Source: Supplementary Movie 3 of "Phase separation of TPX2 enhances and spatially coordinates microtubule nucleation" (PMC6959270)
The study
The authors investigate how TPX2, a protein that stimulates branching microtubule nucleation, works with tubulin, the microtubule subunit. They use purified proteins and cytosol isolated from Xenopus laevis eggs in meiosis; there are no intact cells in this preparation.

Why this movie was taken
To look at TPX2 and tubulin in cytosol without microtubules. GFP-tagged TPX2 (50 nM) and fluorescent tubulin (2 µM) were mixed into cytosol treated with nocodazole, which prevents microtubule polymerization. Imaging was by oblique-TIRF microscopy in a flow chamber near 18 °C; the related figure was taken about 10 min into the reaction. Three panels, apparently the same field: left GFP-TPX2 (green), middle tubulin (red), right merge. The tubulin dye is given as Cy5 in the movie description but Alexa568 in the figure legend. One frame per 0.1 s; the printed clock runs from 0.0 to 8.0 sec. No scale bar is visible in the first and last frames.

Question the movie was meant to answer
How are TPX2 and tubulin distributed in cytosol when microtubules cannot form, and does that distribution change over time?

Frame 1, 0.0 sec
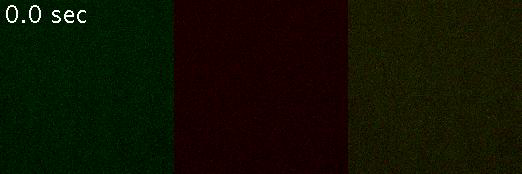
TPX2 and tubulin here show no structure in the egg cytosol, with no microtubule to gather on. In the meiotic egg, TPX2 helps build the spindle: from other work, RanGTP near chromosomes frees it from importins, and it then binds existing microtubules and, with augmin and the γ-tubulin ring complex, promotes nucleation of new branches. Cytosol keeps these soluble factors, along with a large unlabelled tubulin pool, but has no intact cells. Nocodazole binds tubulin dimers and blocks their assembly, so the experiment removes the lattice and asks whether TPX2 and tubulin still associate into larger bodies, such as liquid-like condensates, or remain dispersed. With purified proteins and no microtubules, 50 nM TPX2 does form co-condensates with tubulin in solution (PMC6959992), so bodies would not be a surprise.

At time zero, both proteins' signals are weak and nearly even. Neither forms filaments, consistent with the nocodazole block, and no distinct bright puncta or droplets stand out in either channel or in the merge. The close-up's faint mottling is at the level of noise and compression, so it is not evidence of clusters. Both proteins are probably largely soluble, as single molecules or assemblies too small or fast-moving to resolve, but an even signal may also contain camera offset and the cytosol's own fluorescence, so it does not measure the soluble share. Overlapping uniform signals also cannot show whether TPX2 is bound to tubulin.

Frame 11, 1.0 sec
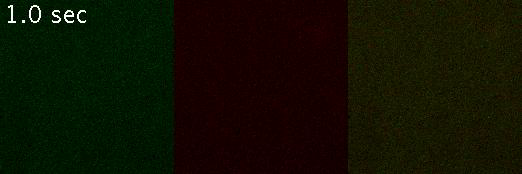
TPX2 and tubulin can share a discrete body even without microtubules. One compact particle carrying both proteins comes in from the field's edge at about 0.1–0.2 sec, blurred at first. Its tubulin sharpens by 0.5 sec, both proteins are brightest at 0.6, both dim through 0.7 and 0.8 sec, and the particle is gone by 0.9. The two signals travel, brighten and fade together, which argues against chance overlap. Their slight offset could come from focus or acquisition differences between channels, so it does not establish separate layers.

The blur–sharpen–blur sequence suggests a preformed particle drifting through the imaging depth rather than assembling and dissolving. It is probably a small TPX2–tubulin co-condensate, but an aggregate would look similar at this size. A faint tubulin haze at 0.9–1.0 sec lies far from where this particle was lost, so it is probably a second, out-of-focus body. The rest of the cytosol stays even, so the earlier reading of largely soluble protein needs one amendment: rare, mobile assemblies large enough to detect also exist.

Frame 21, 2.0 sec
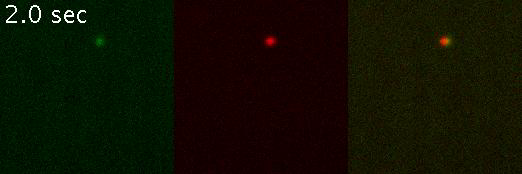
A second body carrying TPX2 and tubulin drifts into view, showing again that the two can associate without a microtubule lattice. A hazy, mainly tubulin signal emerges near 1.4–1.5 sec, drifts across the field through 1.8 sec, and by 2.0 sec is a compact spot bright in both channels. This is probably not new assembly: a diffuse signal tightening within about 0.2 sec fits a preformed particle moving into the thin illuminated, focused layer better than protein recruitment from 50 nM TPX2.

The tubulin haze of 1.0 sec lies on this body's line of travel and is probably the same body, deeper. It is unlikely to be the earlier particle coming back, since that one was lost more than a third of the field away crosswise only 0.1–0.2 sec before the haze, far beyond the steps these bodies take. TPX2 sits slightly behind tubulin along the drift, as expected if the channels were exposed in turn, though misregistration would also do this. Stronger tubulin signal does not give stoichiometry. Elsewhere no filaments form.

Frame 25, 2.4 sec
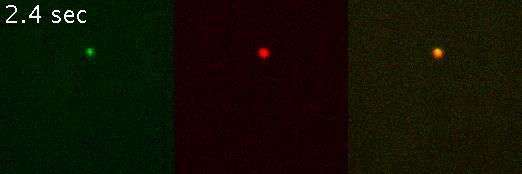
One particle keeps TPX2 and tubulin together throughout this interval while it jostles in the cytosol, so the pairing is more than a momentary overlap. Its path reverses on itself between 2.1 and 2.3 sec and then jumps further along by 2.4 sec, as expected for Brownian motion, perhaps with slow drift. Without microtubules there is no track to steer it.

The gap between the two proteins changes direction from frame to frame. TPX2 at 2.2 and 2.3 sec lies close to where tubulin was one frame earlier, which fits a moving particle exposed first for TPX2, then for tubulin. This argues against the fixed misregistration I left open at 2.0 sec, and gives no evidence of separate TPX2 and tubulin domains.

Both signals dim at 2.3 sec and recover by 2.4 sec, probably from movement in depth rather than protein loss and rebinding. Whether the particle is a liquid condensate or an aggregate remains unresolved.

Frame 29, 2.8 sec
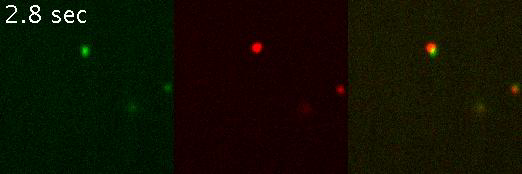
TPX2 and tubulin are paired in several separate bodies, so the association is not peculiar to one particle. While the first stays sharp, a second emerges as tubulin haze at 2.6 sec, strengthens at 2.7 with barely detectable TPX2, then blurs by 2.8 with both proteins faintly visible. A third, hazy at the field's edge, is compact and carries both by 2.8. With three in view together, my earlier "rare" now looks too strong.

The newcomers probably drift in from out of focus. Tubulin appearing first need not mean that it assembles before TPX2: weaker GFP detection and movement between sequential exposures would look the same. The first particle's signals nearly coincide when it moves little at 2.6–2.7 sec, then separate as it shifts at 2.8, again favouring a motion offset. Fusion, which would support liquid behaviour, is not seen.

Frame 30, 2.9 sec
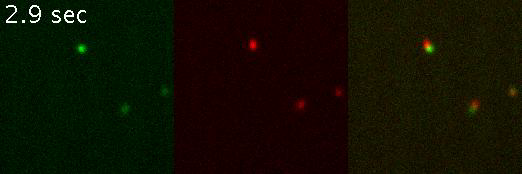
All three TPX2–tubulin bodies persist and move independently, supporting the view that they are preformed, freely diffusing assemblies. The second body tightens and brightens in both proteins while the body near the field's edge dims in both, and the first loses some tubulin brightness but keeps sharp TPX2. Such opposite changes within 0.1 sec point to separate movements in depth, not a cytosol-wide wave of assembly or disassembly. All three also shift toward the same side while diverging in the other direction, so a weak bulk flow probably adds to Brownian motion.

The bodies can also be compared as internal controls: TPX2 and tubulin are clearly offset in the first two, in somewhat different directions, yet nearly coincide in the third. A fixed channel misalignment would displace all three equally, so sequential exposure of moving particles remains the better explanation. The bodies neither touch nor fuse, and no filaments form.

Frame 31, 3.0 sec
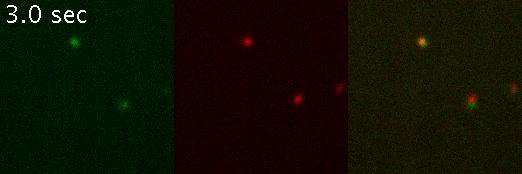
The first body brings TPX2 and tubulin back into register within 0.1 sec: clearly separated at 2.9 sec, they overlap almost completely now. Distinct TPX2 and tubulin domains fixed side by side would have to rotate or rearrange to do that. A mixed particle caught at two moments needs only to slow between exposures. Ordering the positions as TPX2 then tubulin at each time gives a plausible continuous path, with a short last step. The second body, still moving, keeps tubulin displaced from TPX2 along its latest step.

All three bodies shift toward one side again, but this is a different side, roughly crosswise to their shared step at 2.9 sec. Along that earlier direction the first two move on while the edge body does not. One such step could be chance or an unsteady flow on top of Brownian motion. TPX2 nearly vanishes from the body at the field's edge while tubulin remains, though dimmer. This is probably a dim particle leaving focus between exposures, with GFP dropping below detection first; selective TPX2 loss is less likely but not excluded. The bodies show no contact or fusion, so their material state remains open.

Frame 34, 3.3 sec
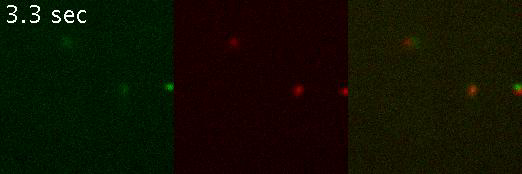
The TPX2–tubulin bodies keep their identity while their brightness swings quickly and reversibly, as expected for intact assemblies diffusing through depth. TPX2 had nearly vanished from the body at the field's edge at 3.0 sec but is sharp by 3.1, which strengthens the focus explanation and makes selective TPX2 loss there unlikely. In the first body, tubulin dims at 3.1 while TPX2 stays sharp, then tubulin brightens at 3.2 as TPX2 fades. With sequential exposures, this probably reflects depth changes between them rather than alternating release and rebinding.

By 3.3 the first body has moved quickly, and its TPX2 signal lies between the last two tubulin positions, again fitting TPX2-first exposure. It heads away from the other two while the edge body presses up against the field's edge and the second body moves roughly crosswise, so no current carries all three equally. The first body, however, has travelled about a third of the field the same way since 1.5 sec, more steadily than jitter alone would give. A flow that differs between bodies, perhaps with depth, plus Brownian motion fits better. No contact or fusion occurs.

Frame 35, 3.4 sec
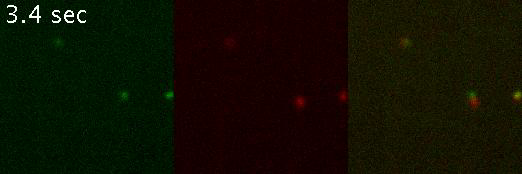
The TPX2–tubulin bodies stay paired while the gaps between their two signals change in opposite ways, as expected for intact mixed particles moving at different speeds. In the body between the other two, the proteins nearly coincided at 3.3 sec but are clearly separated now. In the edge body and the more isolated one, they come closer together. Reading TPX2 before tubulin at each time gives all three a continuous path, with long steps where the gap is wide and short ones where it is narrow. This supports sequential exposure over separate protein domains or a fixed channel shift.

The edge body and its nearest neighbour move the same way while the isolated body goes roughly crosswise, so this agreement is local or chance. The isolated body's tubulin dims while its TPX2 holds and tightens, probably from movement in depth. The bodies neither fuse nor seed filaments.

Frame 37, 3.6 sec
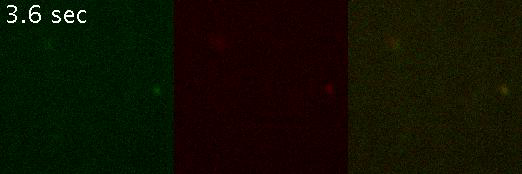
One TPX2–tubulin body leaves view while the other two persist, probably because it moves out of the illuminated, focused layer. In the middle body, both proteins are bright at 3.4 sec. By 3.5 its TPX2 is a broad haze near tubulin's last position and its tubulin is barely detectable, and by 3.6 neither protein can be seen. The broadening favours defocus, with sequential exposure catching TPX2 just before tubulin faded. Dissolution is less likely but cannot be excluded unless the particle returns. This time tubulin drops out first, so weaker GFP detection is not a general rule for which protein vanishes first.

The edge body travels back into the field, its two signals separating at 3.5 and nearly rejoining at 3.6. It now moves the same way as the distant isolated body, while the middle body does not follow. The directional pairing at 3.4 was therefore short-lived, as independent Brownian motion would allow. Both survivors dim, without contact, fusion or filament growth.

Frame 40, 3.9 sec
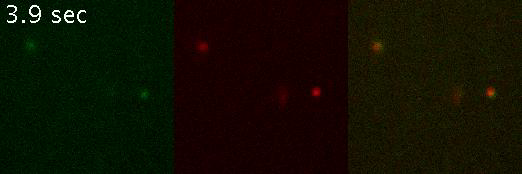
The TPX2–tubulin bodies now seem to ride a shared current in the cytosol, with Brownian jitter on top. The edge body and the distant isolated body move the same way at every step, over fairly similar distances, and a third, mainly tubulin haze that appears between them at 3.7 sec follows. Their sideways wobbles differ. It is the direction the isolated body has kept since it appeared, now joined by the others, so flow is likelier than the chance agreement I allowed at 3.6 sec.

Tubulin leads TPX2 along the drift in both sharp bodies, as TPX2-first exposure predicts. By 3.9 tubulin brightens in both, and TPX2 recovers in the isolated body, so its dimming did not mean dispersal. Movement toward focus is probable, though a shared rise could also reflect illumination.

The haze may be the middle body returning, which would argue against its dissolution, but a newcomer is equally possible. Its TPX2 is barely detectable. No fusion or filament growth occurs.

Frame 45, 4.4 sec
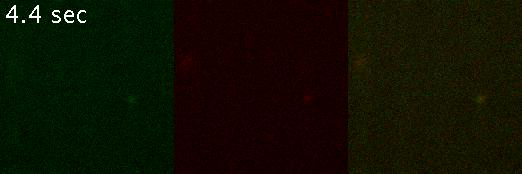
The edge body passes through its brightest focus and fades with TPX2 and tubulin still together, as expected for an intact particle crossing the thin illuminated layer. Both proteins peak and nearly coincide at 4.0 sec, then weaken by 4.2–4.3 yet remain paired at 4.4. The isolated body dims abruptly in both as the edge body peaks. Those opposite changes argue that depth, not the shared illumination I left open at 3.9 sec, drives at least this part of the brightness swing.

Their drift remains largely shared. Both bodies hesitate or step back at about 4.0–4.1 sec, and both then move on the same way, the isolated one first and as mostly tubulin haze. A stop-and-go current with independent jitter fits that better than unrelated Brownian paths: in a single 0.1 sec step the jitter is about as large as the flow, but over a second the flow dominates.

The third haze shows faint TPX2 at 4.0, so it probably carries both proteins, but is lost by 4.1. Defocus is likelier than dissolution. No fusion or filaments appear.

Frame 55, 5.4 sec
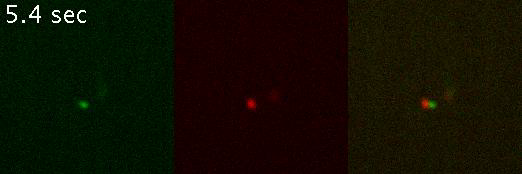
The TPX2–tubulin body that faded by 4.4 sec recovers in both proteins, dims at 4.9–5.0 and is brightest at 5.2–5.4, so it is probably an intact particle changing depth. It also travels persistently one way, slowly until about 4.8 sec and then two to three times faster, covering about a quarter of the field in the last 0.6 sec. That is steadier than jitter alone and fits the same current. Tubulin mostly leads TPX2 along the run, as TPX2-first exposure predicts. The lead reverses briefly at 4.8, when tubulin steps back, and the signals nearly coincided at 4.4, when the body was barely moving; misregistration or two fixed domains would not explain that.

A dim assembly, mainly tubulin haze at first, appears nearby at 4.9 sec and carries faint TPX2 by 5.4. The brighter body passes close by around 5.0–5.1 and leaves it behind: no fusion, though they may lie at different depths. The haze barely advances, so a current carrying everything equally does not fit; depth-dependent flow or chance diffusion remain possible. The isolated body exits across the field's edge after 4.6, and no filaments form.

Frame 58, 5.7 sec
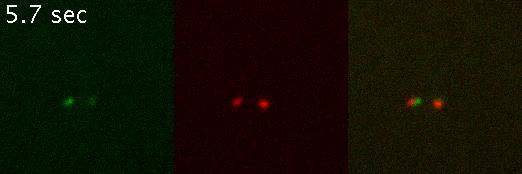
The dim assembly noted at 5.4 sec proves to be a compact body carrying tubulin and TPX2, probably one that has moved into focus. Its tubulin stays hazy through 5.6 sec, then sharpens and outshines its neighbour's within 0.1 sec, too abruptly to suggest growth by recruitment. Its TPX2 tightens too but stays dim. TPX2-first exposure could have caught the body before it was fully in focus, although a lower TPX2 content is also possible.

The leading body's two signals, well separated at 5.4 sec, nearly coincide at 5.5–5.6 as it slows, then separate again as it speeds up, which fits a mixed particle better than fixed domains. Both bodies slow and then jump the same way together by 5.7, keeping a fairly steady spacing. The body that had lagged as a haze now keeps pace, so the shared, stop-and-go flow seems to carry it too. They do not touch or fuse, and no filaments form.

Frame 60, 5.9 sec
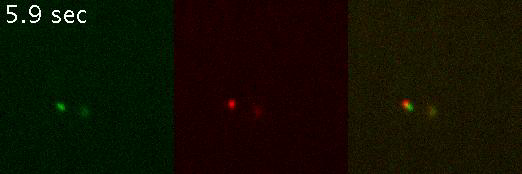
The trailing TPX2–tubulin body slips out of focus with both proteins still together. Its tubulin falls sharply from its 5.7 sec peak by 5.8, while its TPX2 strengthens, and by 5.9 both are a dim, overlapping haze. That weakens the lower TPX2 content I left open at 5.7: the tubulin-heavy look was probably a snapshot caught between depths. Dispersal remains possible but less likely, since the leading body brightens in both proteins at 5.9.

The leading body also gives a good test of exposure order. At 5.8 TPX2 lies ahead of tubulin, reversing their earlier arrangement, and TPX2 at 5.9 falls almost where tubulin was at 5.8. A mixed particle that briefly backtracks and then moves on explains both; a fixed TPX2 side or constant channel shift does not. Its neighbour makes a smaller reversal at the same time, hinting at shared local motion, but by 5.9 their crosswise movements diverge, so independent Brownian motion persists. The bodies do not fuse.

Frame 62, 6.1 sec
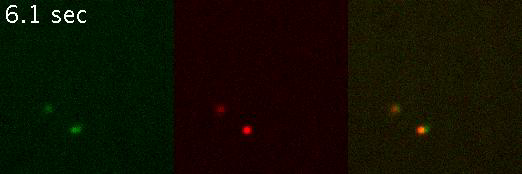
The trailing TPX2–tubulin body comes back bright in both proteins, so its fading at 5.9 sec was almost certainly a loss of focus, not dispersal. It remains a broad, mainly tubulin haze at 6.0, with TPX2 barely detectable, then tightens within 0.1 sec as its neighbour dims in both proteins. Opposite changes again point to separate movements in depth. Tubulin is the stronger signal on its return, but as at 5.7 this could reflect different depths at the two exposures and does not set composition.

The leading body's tubulin lies to one side of TPX2 across its path at 5.9 and to the other side at 6.0, while staying ahead along the drift. TPX2-first exposure of a jittering mixed particle gives one continuous zigzag path.

Both bodies advance almost equally along their shared direction, yet the trailing one moves much farther crosswise. Weak local flow plus independent Brownian motion fits this best. Their separation widens, so fusion remains untested.

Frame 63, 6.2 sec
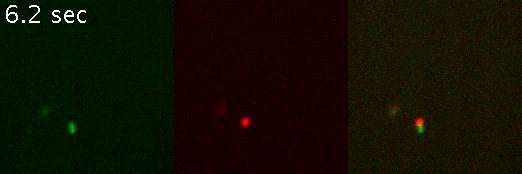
The trailing TPX2–tubulin body turns sharply and stays bright in both proteins. Its TPX2 signal is drawn out along the drift at 6.1 sec but crosswise at 6.2, each time pointing toward the tubulin position of the same moment, while tubulin stays nearly round. This is probably motion smear during the TPX2 exposure. A rigid elongated aggregate that rotated should stretch tubulin too, although a TPX2-only extension cannot be fully excluded. TPX2 at 6.2 also lies between the two successive tubulin positions, so TPX2-first exposure again gives one continuous path.

The leading body fades further, its tubulin to a faint haze and its TPX2 less so, probably as it sinks deeper out of focus between exposures. Its tubulin now lies behind its TPX2, suggesting a brief backtrack while its neighbour mainly moves crosswise. That weakens the case for shared flow over this step. The bodies move closer but do not touch, so fusion remains untested.

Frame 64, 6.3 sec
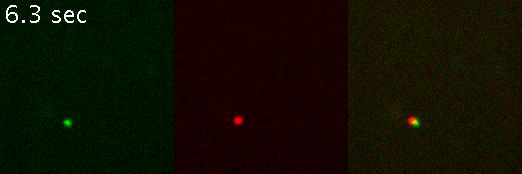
The trailing TPX2–tubulin body turns back along the earlier drift and keeps both proteins together. Its TPX2, drawn out at 6.2 sec, is compact and nearly round now that the gap to tubulin has narrowed. A shape that rounds up within 0.1 sec as the apparent movement between exposures shortens supports the motion smear I proposed, although an elongated particle turning end-on could look similar. TPX2 at 6.3 falls between the two successive tubulin positions, so TPX2-first exposure again gives a continuous path, and the reoriented offset does not fit a fixed channel shift.

The leading body is now almost lost in both proteins, completing the fade that began at 6.1. Sinking out of the imaged layer is probable; dispersal cannot be excluded unless it returns. It was not absorbed by its neighbour: the two were still well apart when last seen, and the survivor shows no clear gain in size or brightness. The surrounding cytosol remains even and free of filaments.

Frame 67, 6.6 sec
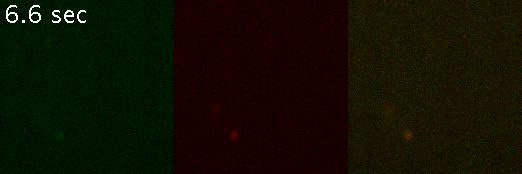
The trailing TPX2–tubulin body slips out of focus with both proteins still associated. It is sharp and almost completely overlapped at 6.4 sec, dims abruptly in both by 6.5, and by 6.6 keeps a small, dim tubulin spot with barely detectable TPX2 at the same place. Loss of focus is likelier than dispersal, given its earlier recoveries, but only a return would settle it.

TPX2 at 6.5 lies almost where tubulin was at 6.4, again fitting TPX2-first exposure. Tubulin is now the drawn-out signal at 6.5 while TPX2 stays compact, then rounds up by 6.6. Stretching is therefore not peculiar to TPX2, which favours motion smear, perhaps with defocus, over a TPX2-rich extension.

Faint tubulin haze lingers near the leading body's last position and becomes clearer at 6.6, so that body probably sank out of focus rather than dispersed, although a newcomer is possible. The two remain apart, without fusion or filament growth.

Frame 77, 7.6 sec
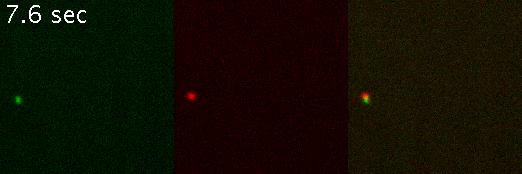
A TPX2–tubulin body comes back into focus while its neighbour disappears, again as expected for intact particles moving independently in depth. The hazy body near the leading body's last position is still diffuse at 6.9 sec, then compact by 7.1 with bright tubulin and dim TPX2; TPX2 strengthens by 7.3 and is sharp by 7.5–7.6. A near-continuous faint tubulin trail links it to the leading body, so it is probably that body returning, which argues against its dispersal, although a newcomer cannot be excluded. The trailing body's tubulin briefly rebounds at 6.8, fades to a trace by 6.9–7.0 and is not clearly seen after that. Because both were visible apart until then, the bright body is neither the trailing one relocated nor a visible merger.

Once sharp, it jitters while creeping in the same direction as before, step after step, though more slowly than the pair moved around 5–6 sec. Tubulin's offset from TPX2 swings to three different sides at 7.3, 7.4 and 7.6 sec, and TPX2 at 7.4 lies close to tubulin's 7.3 position. That fits TPX2-first exposure of a moving particle, not a fixed channel shift, though a tumbling two-domain particle remains possible. No filaments form.

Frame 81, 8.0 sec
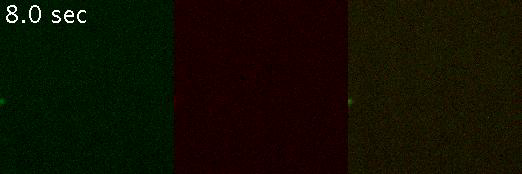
The last visible TPX2–tubulin body is carried out across the field's edge, so its loss is probably a departure rather than dispersal. It creeps along until 7.8 sec, then jumps toward the edge by 7.9. At 8.0 its TPX2 is cut off by the edge and tubulin is only a trace, as expected if the body crossed between exposures. It is probably the body that lay against the opposite edge at 3.3 sec, so it has kept both proteins while crossing the whole field in about 4.7 sec.

On the way out, tubulin dims at 7.8 while TPX2 is sharp, then TPX2 is faint at 7.9 while tubulin recovers. In TPX2-first order, the two dim exposures are consecutive, so a single brief dip out of focus explains both, without alternating loss and rebinding of each protein.

Over these eight seconds the cytosol shows no filaments, only a few mobile bodies carrying both proteins, which jitter while a flow takes them mostly one way across the field. TPX2 and tubulin can therefore share assemblies without microtubules. Without visible fusion or growth, whether these are liquid condensates or aggregates remains open, and the clip is too short to show slow changes in their abundance.

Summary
In egg cytosol, TPX2 normally works on microtubules, where, from other work, it promotes branching nucleation. Nocodazole removes that lattice here, and no filament forms in eight seconds, whereas the paper's untreated-cytosol movie shows microtubules by about five minutes. At 0.0 sec both signals are even, but a few compact bodies then carry both proteins. One appears at 0.1–0.8 sec, a second drifts in by 2.0, and three are in view by 2.8–2.9 sec. One of these can be followed, with hazy gaps, from the edge at 3.3 sec to its exit across the opposite edge at 8.0; a neighbour accompanies it from 4.9 to about 7.0 sec.

The bodies brighten and fade within tenths of a second, often in opposite directions at once (4.0 and 6.1 sec), and some recover. That fits intact particles moving in and out of the thin imaged layer better than assembly and dissolution. Their motion combines Brownian jitter with a sustained, uneven flow: about four steps in five go the same way, at an average of roughly a sixth of the field width per second. Some bodies lag for a time (2.8–3.4 sec), perhaps at another depth. The shifting gap between the two proteins is movement between a TPX2 exposure and a tubulin exposure: TPX2 to tubulin in one frame, and tubulin to TPX2 in the next, are both short steps, while TPX2 to the next frame's tubulin is about twice as long. Separate domains would not give that order. No contact or fusion is seen.

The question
The movie answers this partly. On distribution, without visible microtubules TPX2 and tubulin share sparse, mobile bodies, best seen at 2.9, 3.9 and 6.1 sec, in otherwise featureless cytosol. Much of both proteins is probably dispersed, but the even signal may include camera offset and cytosol fluorescence, so the soluble share is not measured. From none to three bodies are in view at different moments. This turnover probably reflects flow and focus, so there is no evidence that the underlying distribution changes. The even TPX2 signal falls by about 15% on the display while tubulin's does not fall; bleaching could explain it. Eight seconds from one field cannot show slow growth or loss. Nor can the movie show whether the bodies are liquid condensates or aggregates, or whether TPX2 is needed to form them.

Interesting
1. Tubulin joins TPX2 bodies although nocodazole blocks its assembly, so co-assembly may not need polymerization. Confidence is high for co-localization and low for mechanism. With purified proteins at the same 50 nM TPX2, co-condensates form in solution and nucleate microtubules (PMC6959992). Deplete TPX2, or add mutants with weakened tubulin binding, and check whether tubulin bodies remain; nocodazole washout would show whether filaments grow from them in cytosol.

2. The bodies sit in otherwise even cytosol and pass nearby without merging (about 5.0–5.1 sec). This could be a dilute phase alongside condensates, or stable aggregates in solution. Confidence is low, since the neighbours may lie at different depths. Titrate TPX2 for a threshold concentration, and use photobleaching of settled bodies and forced contact with optical tweezers to test exchange and fusion.

3. Tubulin relative to TPX2 seems to vary between bodies and over time (3.9 and 6.1 sec). Composition might differ, but depth and exposure timing probably explain much of it. Confidence is low. Simultaneous two-colour imaging of tethered bodies in stopped flow, with swapped fluorophores, would measure true ratios.

